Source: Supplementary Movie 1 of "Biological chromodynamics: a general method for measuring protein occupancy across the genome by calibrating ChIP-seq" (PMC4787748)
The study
The authors develop a way to calibrate ChIP-seq, by mixing budding yeast (Saccharomyces cerevisiae) with cells of a second yeast species, so that the amount of a protein on the chromosomes can be compared between samples. They apply it to cohesin, the complex that holds sister chromatids together, at different stages of the cell cycle and in mutants.

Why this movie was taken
It gives a live-cell view of cohesin to set beside the sequencing data, which come from fixed cells. The cells are tetraploid S. cerevisiae (strain K18719, 64 chromosomes before replication) with two endogenous proteins tagged: the cohesin subunit Scc1 with EGFP (green) and the kinetochore protein Mtw1 with mCherry (red). They were grown in YPD at 25°C, placed on an agarose patch containing medium, and filmed by spinning disc confocal microscopy, one picture every 2 min. Single merged-colour panel; no clock or scale bar is visible in the frames supplied, and video frames may be repeated.

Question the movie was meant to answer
Where is cohesin in living cells relative to the kinetochores, and do its amount and position change over the cell cycle?

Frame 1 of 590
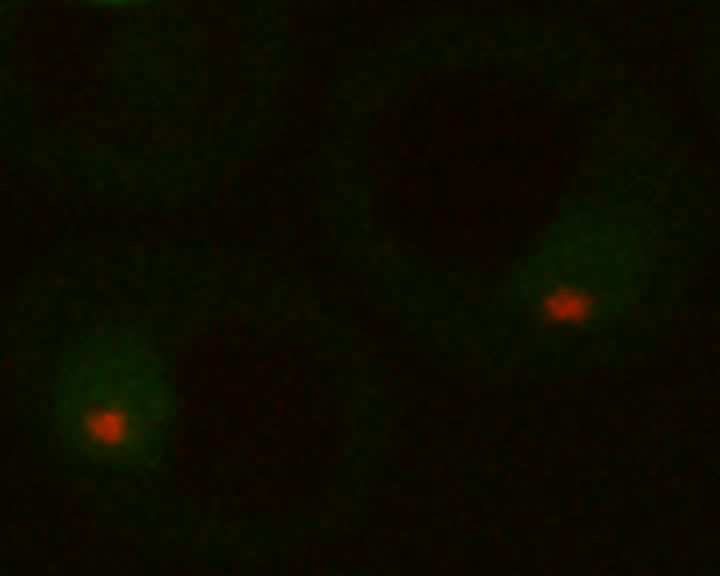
Cohesin is a ring complex that loads onto chromosomes, and the links it builds during replication hold sister chromatids together until separase cuts its Scc1 subunit at anaphase. Yeast cells then make new Scc1 in late G1, so nuclear Scc1-EGFP should rise and fall with each cycle. Mtw1-mCherry marks the kinetochores, which budding yeast keeps clustered near the spindle pole bodies because microtubules stay attached for nearly the whole cycle. ChIP work finds cohesin especially dense around centromeres; the movie asks whether living cells concentrate it there too, and when.

Two cells are clearly visible. Each holds its many kinetochores in a single cluster toward one side of a nucleus that Scc1 fills only faintly and fairly evenly, with no obvious enrichment beside Mtw1. The large signal-free space next to each nucleus is probably the vacuole. An unsplit cluster with little Scc1 fits G1, with most cohesin from the previous cycle gone and resynthesis low or just starting. The lower cell's nucleus is slightly brighter, so it may be a little further along, though focal depth could also explain that. A brighter Scc1 signal at the upper edge probably belongs to a neighbour at a cohesin-rich stage. One frame cannot fix the stage; the coming rise in Scc1 and any kinetochore splitting will test it.

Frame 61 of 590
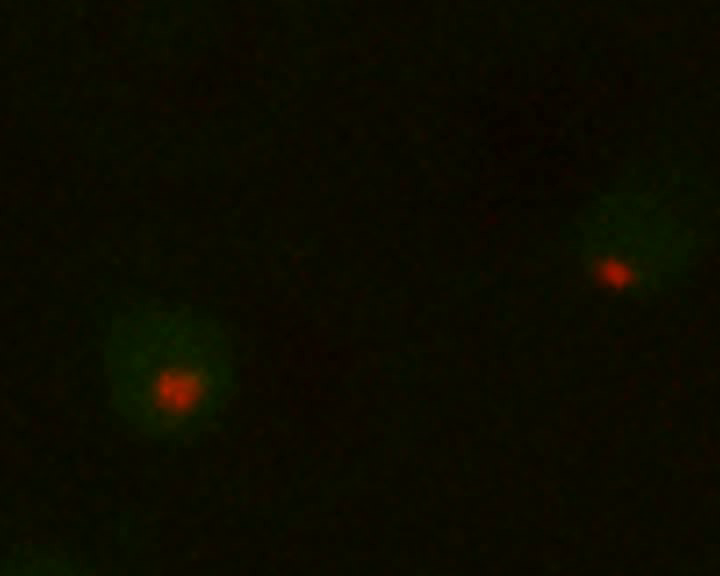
Neither cell has visibly moved on in its cycle. Each still keeps its kinetochores in one unsplit Mtw1 cluster at the edge of a nucleus with faint, diffuse Scc1, so there is no sign yet of a burst of cohesin synthesis or of a bipolar spindle pulling sister centromeres apart. This still fits G1, but the absence of any Scc1 rise gives no support to my suggestion that the lower cell was further along.

The lower cell's cluster now looks broader and lumpier, without forming two separate groups. Probably the kinetochores, held by short microtubules around the spindle pole body, are being seen from a different angle as the nucleus turns. A focal shift contributes: the upper cell's kinetochores briefly vanish and return, and the vacuole outlines fade. Early loosening of the cluster is possible but unproven. Scc1 shows no clear concentration beside Mtw1, as expected if little cohesin is yet loaded around centromeres. The bright neighbour's loss from view cannot be read as Scc1 cleavage.

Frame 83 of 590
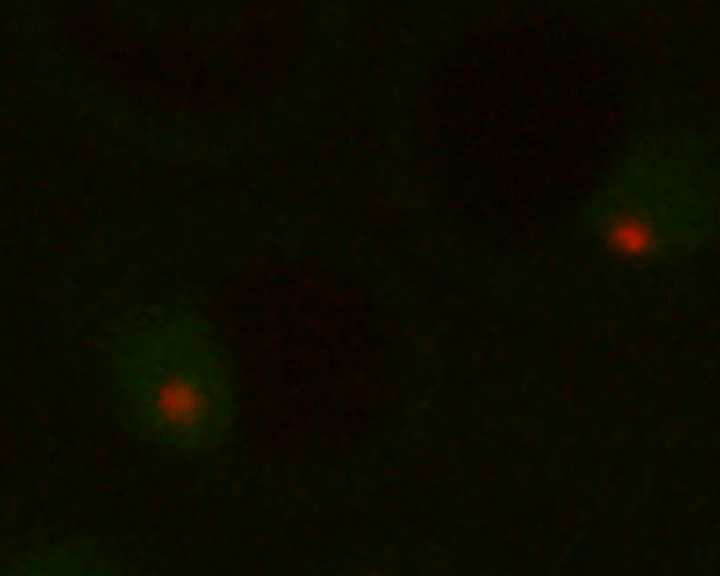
Both cells still look like G1. Their kinetochores stay in one cluster each, and Scc1 remains faint and diffuse with no focus beside Mtw1, so neither a rise in cohesin nor a lasting sister-kinetochore split has appeared. Because video frames repeat, this interval probably covers only a few 2-min pictures, too short to call it a delay.

The lower cell's cluster briefly shows a dimmer centre ringed by Mtw1, then becomes compact. In other work, G1 kinetochores form a rosette around the spindle pole body on short microtubules; this cell probably turned its rosette end-on and then tilted it. That supports nuclear rotation over early loosening for the lumpy shape noted before. The upper cell's cluster lengthens along the nuclear edge and then rounds up again, which fits a rosette seen from the side better than a stable bipolar spindle, though a brief separation is not excluded. The lower nucleus now looks flattened where it meets the probable vacuole, which may be pressing on it.

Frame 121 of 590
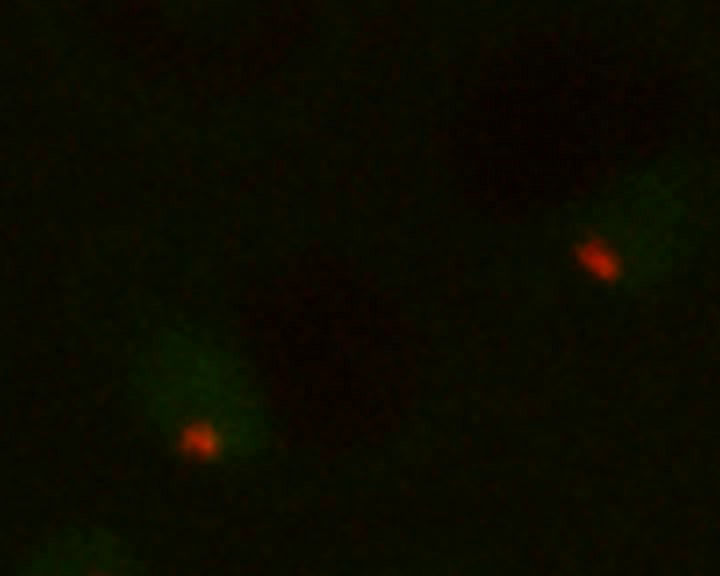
Both cells swing their kinetochores around the nuclear edge while cohesin stays low, so they still look like G1. The lower cell's cluster, earlier seen over its nucleus, now sits at one end of an elongated Scc1-filled nucleus. The upper cell's cluster shifts along its nuclear edge and becomes a short bar lying along that edge. Because these movements change each cluster's place relative to its own nucleus, they are not just drift of the field. In other work, cytoplasmic microtubules pull on the spindle pole body and turn the nucleus; that is probably happening here, though no microtubules or poles are labelled.

The bar fits a rosette seen edge-on, but an early short spindle separating sister kinetochores could look similar; two lasting lobes would decide it. Scc1 remains diffuse, with no clear rise and no focus beside Mtw1, which argues against a loaded pericentromere. Judging by repeated images, only about three new pictures (roughly 6 min) have passed.

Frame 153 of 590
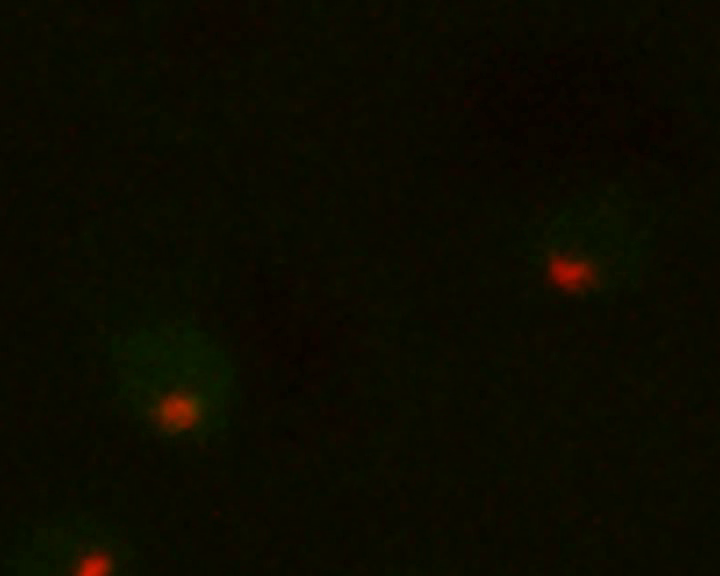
The upper cell's kinetochores are probably being towed by their spindle pole body, with the nucleus deforming behind. The Mtw1 cluster swings from the nuclear flank to the narrow tip of a stretched nucleus, sits nearly outside the Scc1 signal for one picture, then returns toward the lower edge as the nucleus rounds up. In other work, cytoplasmic microtubules anchored at the cortex produce such brief pulls; no poles or microtubules are visible here.

The bar seen earlier rounds up at once and the cluster only becomes short and notched again at the end, so an edge-on or tilting rosette now looks likelier than a lasting short spindle. The lower cell's cluster also broadens, then compacts, without splitting.

Scc1 shows no focus at the upper kinetochores. In the lower cell it is up to about half as bright again over Mtw1 as in the brightest part of the nucleus, in three of the four pictures. Bleed-through could supply part of this, but the equally bright upper Mtw1 gives no such signal, so a little cohesin may already sit there. Both nuclei dim, the upper by more than half, and the vacuole outlines fade too, so focus or bleaching explains this better than cohesin loss. A third cell's single cluster comes into view below. G1 remains the best fit after about four new pictures (roughly 8 min).

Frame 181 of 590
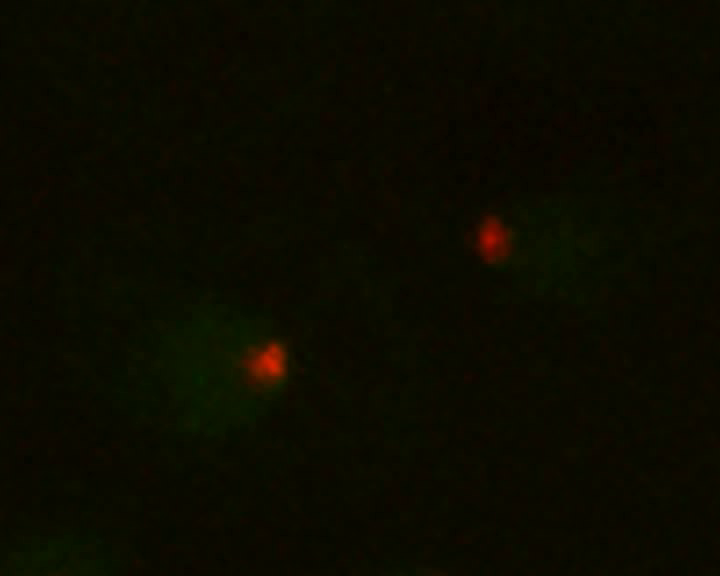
The spindle pole bodies are probably being pulled by cytoplasmic microtubules, and the nuclei follow. In about two new pictures (roughly 4 min), the lower cell's Mtw1 cluster swings a quarter turn around its nucleus to the side facing the upper cell, while the upper cell's cluster moves to the facing tip of its own nucleus. The two nuclei shift in opposite directions, each led by its kinetochores, so field drift cannot explain this.

In other work, G1 cells turn the pole body toward the site of the next bud. That could be happening here, but no bud outline or microtubule is visible, and the turn may be just another brief swing.

The upper cluster now lies as a short bar across the nuclear tip, as a side-on rosette facing its pole would. The lower one becomes notched without parting into two groups. Scc1 stays faint and shows no focus at the upper kinetochores. Over the lower ones it remains only slightly above the rest of the nucleus (about 1.4-fold) and does not grow, so neither cell is yet clearly building up cohesin around its centromeres.

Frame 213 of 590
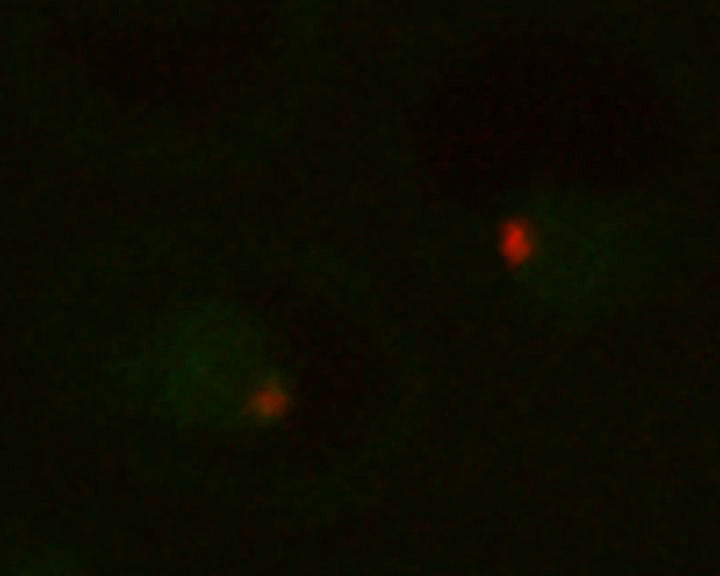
The lower cell's kinetochores keep swinging with their spindle pole body, and cohesin has not yet clearly risen around them. Over about four new pictures (roughly 8 min), the Mtw1 cluster moves to another nuclear edge, then over the nucleus, then back beside the probable vacuole, so the previous turn looks like another brief swing, not lasting orientation to a bud site.

Scc1 over these kinetochores stands about 1.7-fold above the brightest part of the nucleus in the first three pictures, little more than before. In the last it falls level with the nucleus as Mtw1 dims too, probably through focus, leaving only a faint Scc1 fringe at one edge of the cluster. The upper cell's bright cluster still has no Scc1 of its own, so bleed-through is unlikely to explain all of the lower signal.

In other work, Scc1 and its Scc2/4 loader reach centromeres only as cells leave G1, and cohesin loaded there spreads into flanking chromatin (PMC3627958). The weak excess could be the first of this loading, or cohesin left from the previous cycle; only growth would tell.

The lower cluster is lobed but has not split, and the upper cluster's disappearance and return is a focus change.

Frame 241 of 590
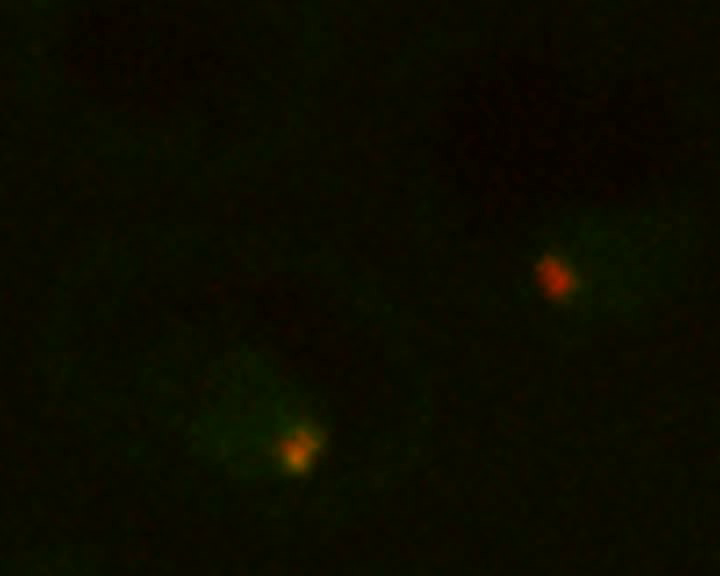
The lower cell has now clearly begun concentrating cohesin around its centromeres. In the first of about two new pictures (roughly 46 min into the movie), Scc1 over its Mtw1 cluster nearly doubles from its highest earlier levels, and it rises again in the next, to about 2.5 times the brightest part of the nucleus. Mtw1 itself is no brighter than before, so neither focus nor bleed-through explains the gain.

The rest of the lower nucleus stays about level, so the change is not a general rise in Scc1. Newly made cohesin is probably being captured at centromeres as fast as it appears. In other work, making Scc1 is enough to bring the Scc2/4 loader to centromeres and start loading there (PMC3627958). This fits late G1 or early S phase; DNA replication itself is not visible.

The lower kinetochores form a notched, lobed cluster but have not parted into two groups. The upper cell's cluster gains a faint Scc1 signal in the second picture, about twice its nuclear level, so the same loading may be starting there only about 2 min later.

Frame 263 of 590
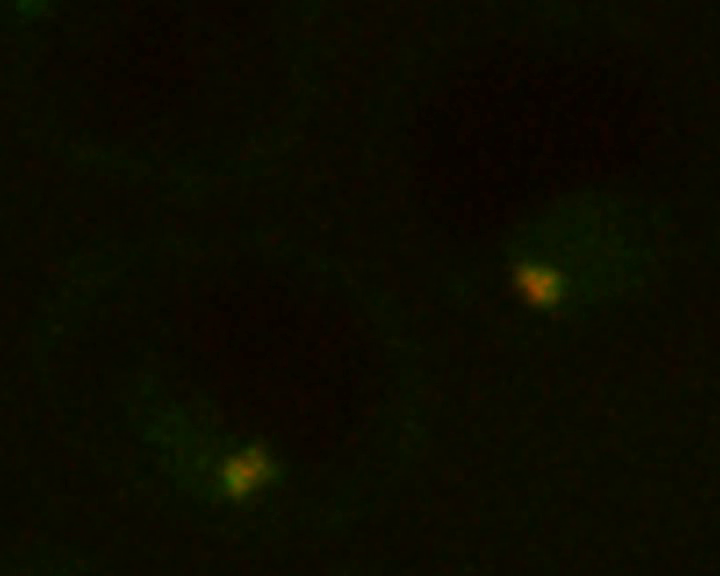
The upper cell is now concentrating cohesin at its centromeres too, only about 2 to 6 min behind the lower cell, which confirms the start suspected from its faint signal. Over about three new pictures (roughly 6 min), Scc1 first strengthens at the end of its Mtw1 cluster facing the nuclear interior, where pericentromeric chromatin should lie, then overlaps and fringes most of the cluster. The same sequence in two cells makes a chance focus change unlikely.

The upper nucleus keeps its diffuse Scc1 and may brighten slightly, so new synthesis probably supplies the centromeres. In the lower cell, centromeric Scc1 pauses: it dips together with Mtw1 for one picture, probably through focus, and ends where it stood two pictures before. Its higher ratio to Mtw1 reflects the dimmer Mtw1 rather than more cohesin, and the upper cell has caught up by the end.

Both clusters are lobed but unsplit, so cohesin accumulates before any lasting kinetochore separation, consistent with late G1 or S phase. The lower nucleus stretches along the probable vacuole, with kinetochores at one end, probably still being towed by its pole body.

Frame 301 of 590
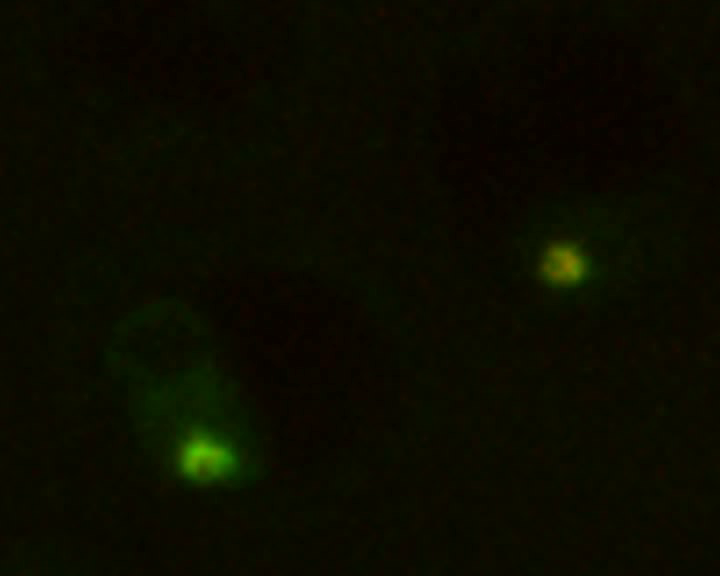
The lower cell is now making cohesin fast enough to enrich its centromeres strongly and raise Scc1 through the rest of its nucleus. In about three new pictures (roughly 6 min), Scc1 comes to dominate the Mtw1 cluster, with the largest step, close to a doubling, in a single picture. The gain persists and Mtw1 barely changes, so focus is a minor part of it. Because the diffuse signal rises too, about 10 min after the centromeres began to gain, centromeres no longer seem to capture nearly all new cohesin; chromosome arms are probably loading it as well, though unbound Scc1 would look the same.

At the nuclear end opposite the kinetochores, Scc1 outlines a dim-centred ring. In other work, the nucleolus lies opposite the pole body and its rDNA binds cohesin, so this may be an rDNA loop. Its centre is about as bright as the cytoplasm, not dark like the large vacuole beside it, which favours nucleolus over a small vacuole, although blur could fill in a small dark space.

The upper cell trails, its Scc1 gaining on Mtw1 as its bar-shaped cluster becomes a small, dim-centred ring, probably a rosette turning end-on. Its diffuse nuclear Scc1 does not rise. An early short spindle remains possible, but neither cluster shows two separate lobes, so S phase fits both.

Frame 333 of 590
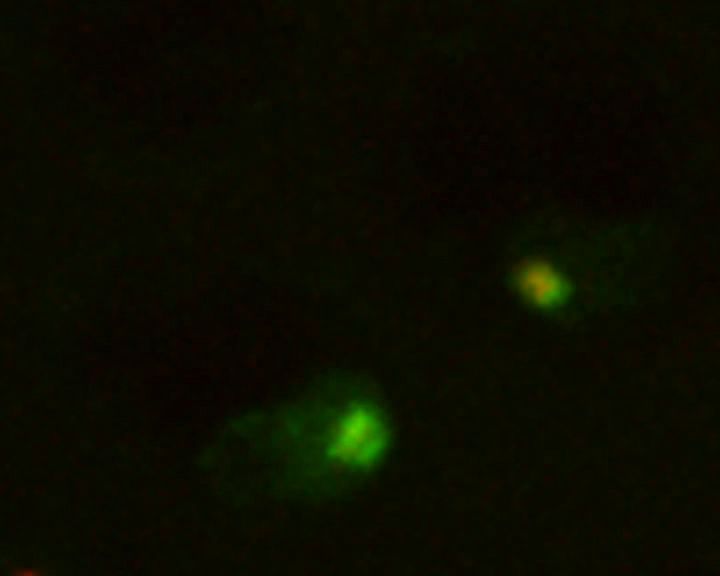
The lower cell keeps adding cohesin around its centromeres and through its nucleus while the whole nucleus swings about a quarter turn around the probable vacuole. Over about four new pictures (roughly 8 min), its Scc1 patch grows larger and brighter until it outshines Mtw1, which itself hardly changes, and diffuse nuclear Scc1 climbs by about half. The patch becomes streaked and lobed, with Mtw1 threaded through it. Cohesin could be forming a sleeve of pericentromeric chromatin around a very short spindle, but Mtw1 shows no two lasting groups, so S phase still fits.

The Scc1-rimmed ring turns with the nucleus and stays opposite the kinetochores, then fades to a partial arc. Keeping that position favours a nucleolar structure such as rDNA, or chromatin at the nucleolar edge, over an unrelated small vacuole, though a vacuole pressed into the nucleus is not excluded.

The upper cell still lags. Its kinetochores end at the nuclear tip, with Scc1 strongest on their inward side, as expected for pericentromeric chromatin extending behind attached kinetochores.

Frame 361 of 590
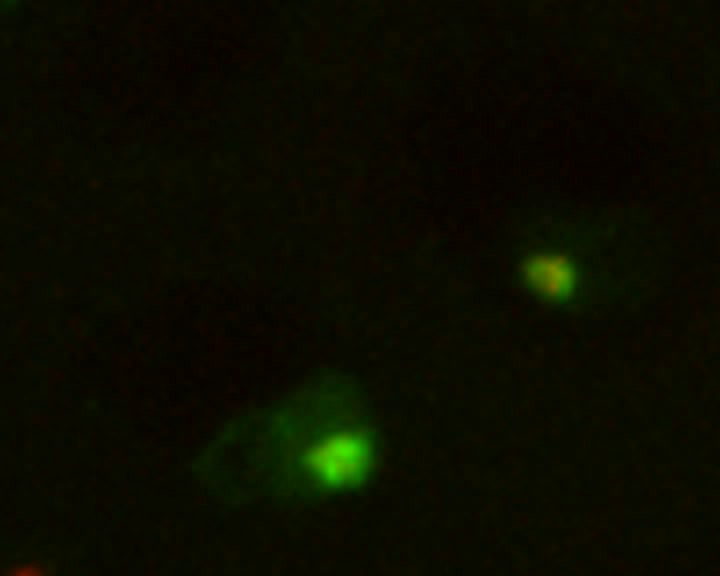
The lower cell continues to gain cohesin, both around its centromeres and more modestly through its nucleus. Over about two new pictures (roughly 4 min), its Scc1 patch loses the streaks seen earlier and becomes a brighter, lobed body of almost the same size, with only traces of Mtw1 showing inside, while diffuse nuclear Scc1 rises by about a tenth. The smoother look is therefore more likely added cohesin and a change of view than tighter packing, and the streaked sleeve was probably one view of this lobed mass. Mtw1 still shows no two lasting groups, so S phase or very early mitosis, before a clear bipolar spindle, fits.

The Scc1-outlined ring returns as a fuller, tapered loop, so its earlier fading was probably focus rather than loss. It stays at the nuclear end away from the kinetochores, still compatible with rDNA or an indenting vacuole.

In the upper cell, Scc1 spreads from the inward side to surround most of the Mtw1 cluster, whose kinetochores remain together. Its Scc1 is well below the lower cell's, and it is probably following the same course.

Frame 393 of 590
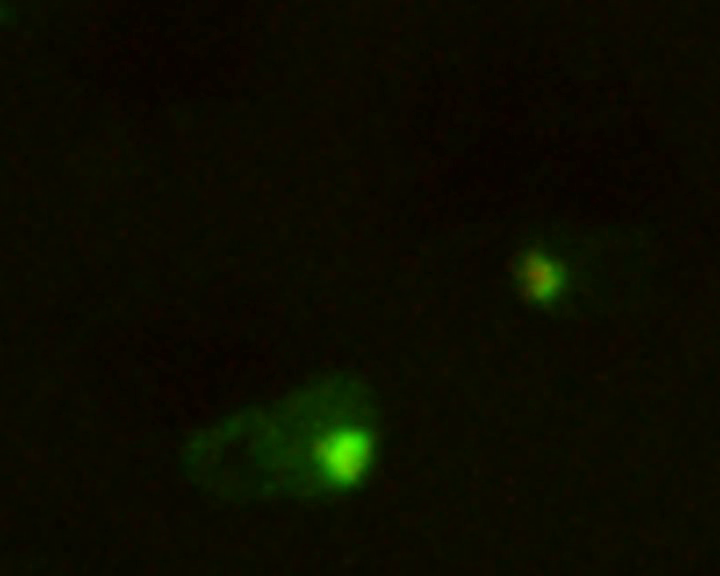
The lower cell is keeping its cohesin-rich centromeres gathered as one unit, with no sign yet of anaphase. Over about three or four new pictures (roughly 6 to 8 min), its Scc1 mass narrows into an oval with Mtw1 in the core, then becomes a solid, bright body with Mtw1 mostly masked. This fits pericentromeric chromatin enclosing the kinetochores from several sides. A metaphase spindle seen side-on should instead show two Mtw1 groups flanking the Scc1, so late S phase or early mitosis still fits, though an end-on spindle could hide the split.

Scc1's dim-centred loop opens into a rounder lobe, set off from the main nucleus by a slight waist, then looks smaller and patchier. This is probably chromatin, perhaps rDNA, around a Scc1-poor nucleolus; an indenting vacuole or a focus change could look similar.

The upper cell encloses its Mtw1 cluster with Scc1, but ends with Scc1 stronger on the inward side and Mtw1 outermost. That one-sided arrangement suggests its kinetochores still face a single pole region.

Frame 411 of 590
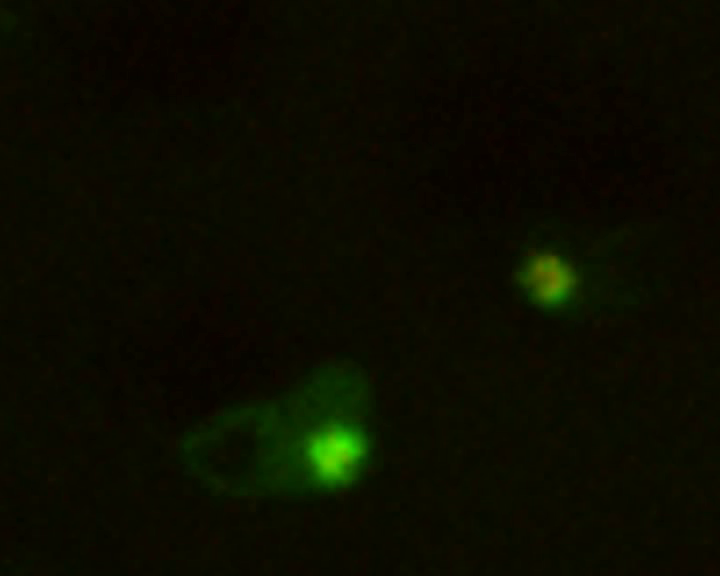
Both cells keep their cohesin-coated centromeres together, and neither shows anaphase: Scc1 stays high and no two lasting Mtw1 groups appear. Only one new picture (about 2 min) seems to fall in this interval, so these are single-step changes.

The upper cell's cluster becomes larger and rounder, with Mtw1 in the centre and Scc1 around nearly all of it. Pericentromeric chromatin probably surrounds the kinetochores, and the cluster has turned nearer end-on. The earlier one-sided arrangement was therefore weak evidence for a single pole region, since viewing angle alone may change it, and an end-on short spindle could look like this too.

The lower cell's solid Scc1 mass becomes broader and lobed again, more likely through tilt or focus than cohesin loss. Its Scc1 loop sharpens into a thin, nearly complete rim joined to the main nucleus, so the patchiness before was not breakdown. In other work, mitotic rDNA forms such loops, but nuclear signal around an indenting vacuole remains possible.

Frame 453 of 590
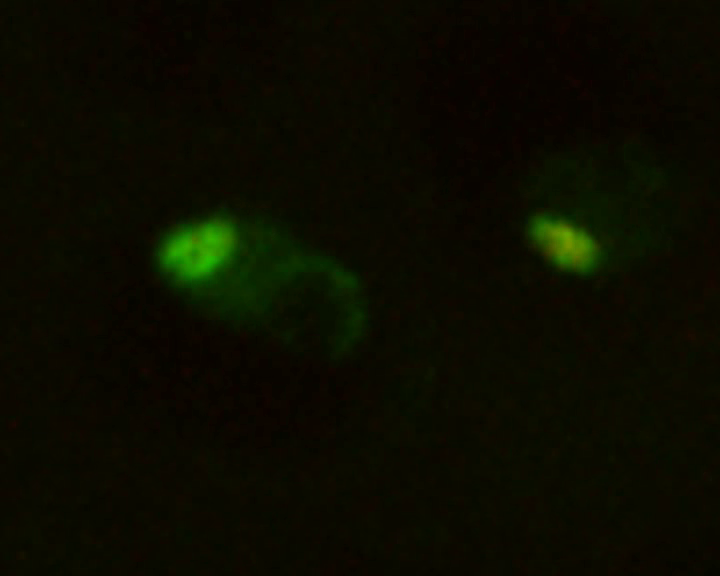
The lower cell's spindle pole body is probably dragging its nucleus around. For three of about five new pictures (roughly 10 min in all) the nucleus turns only modestly, then within one new picture it swings by well over a quarter turn and shifts toward its kinetochore end. The upper nucleus barely moves at that step and the lower cell's vacuole stays roughly in place, so this is neither field drift nor the whole cell rolling; the nucleus slides around its vacuole. Dynein or cortical capture of cytoplasmic microtubules could be steering it toward a bud neck, but neither is visible. The Scc1-edged loop stays opposite the kinetochores, ending as an arc, which again favours a nuclear structure such as rDNA or the nucleolar edge.

The lower cell's Scc1 mass broadens into a mottled oval with Mtw1 specks in its dimmer core, so pericentromeric cohesin probably forms a shell around the kinetochores. Mtw1 also spreads into its longest outline so far, without a gap, which could be a loosening cluster or an early short spindle. Scc1's lower peak is more likely spreading or focus than cleavage, since the nuclear total falls little. The upper cell's cluster fades and returns with focus, then becomes a bar along the nuclear edge, with Mtw1 central and Scc1 extending past both ends. Neither cell shows the two Mtw1 groups of a side-on metaphase spindle, or anaphase.

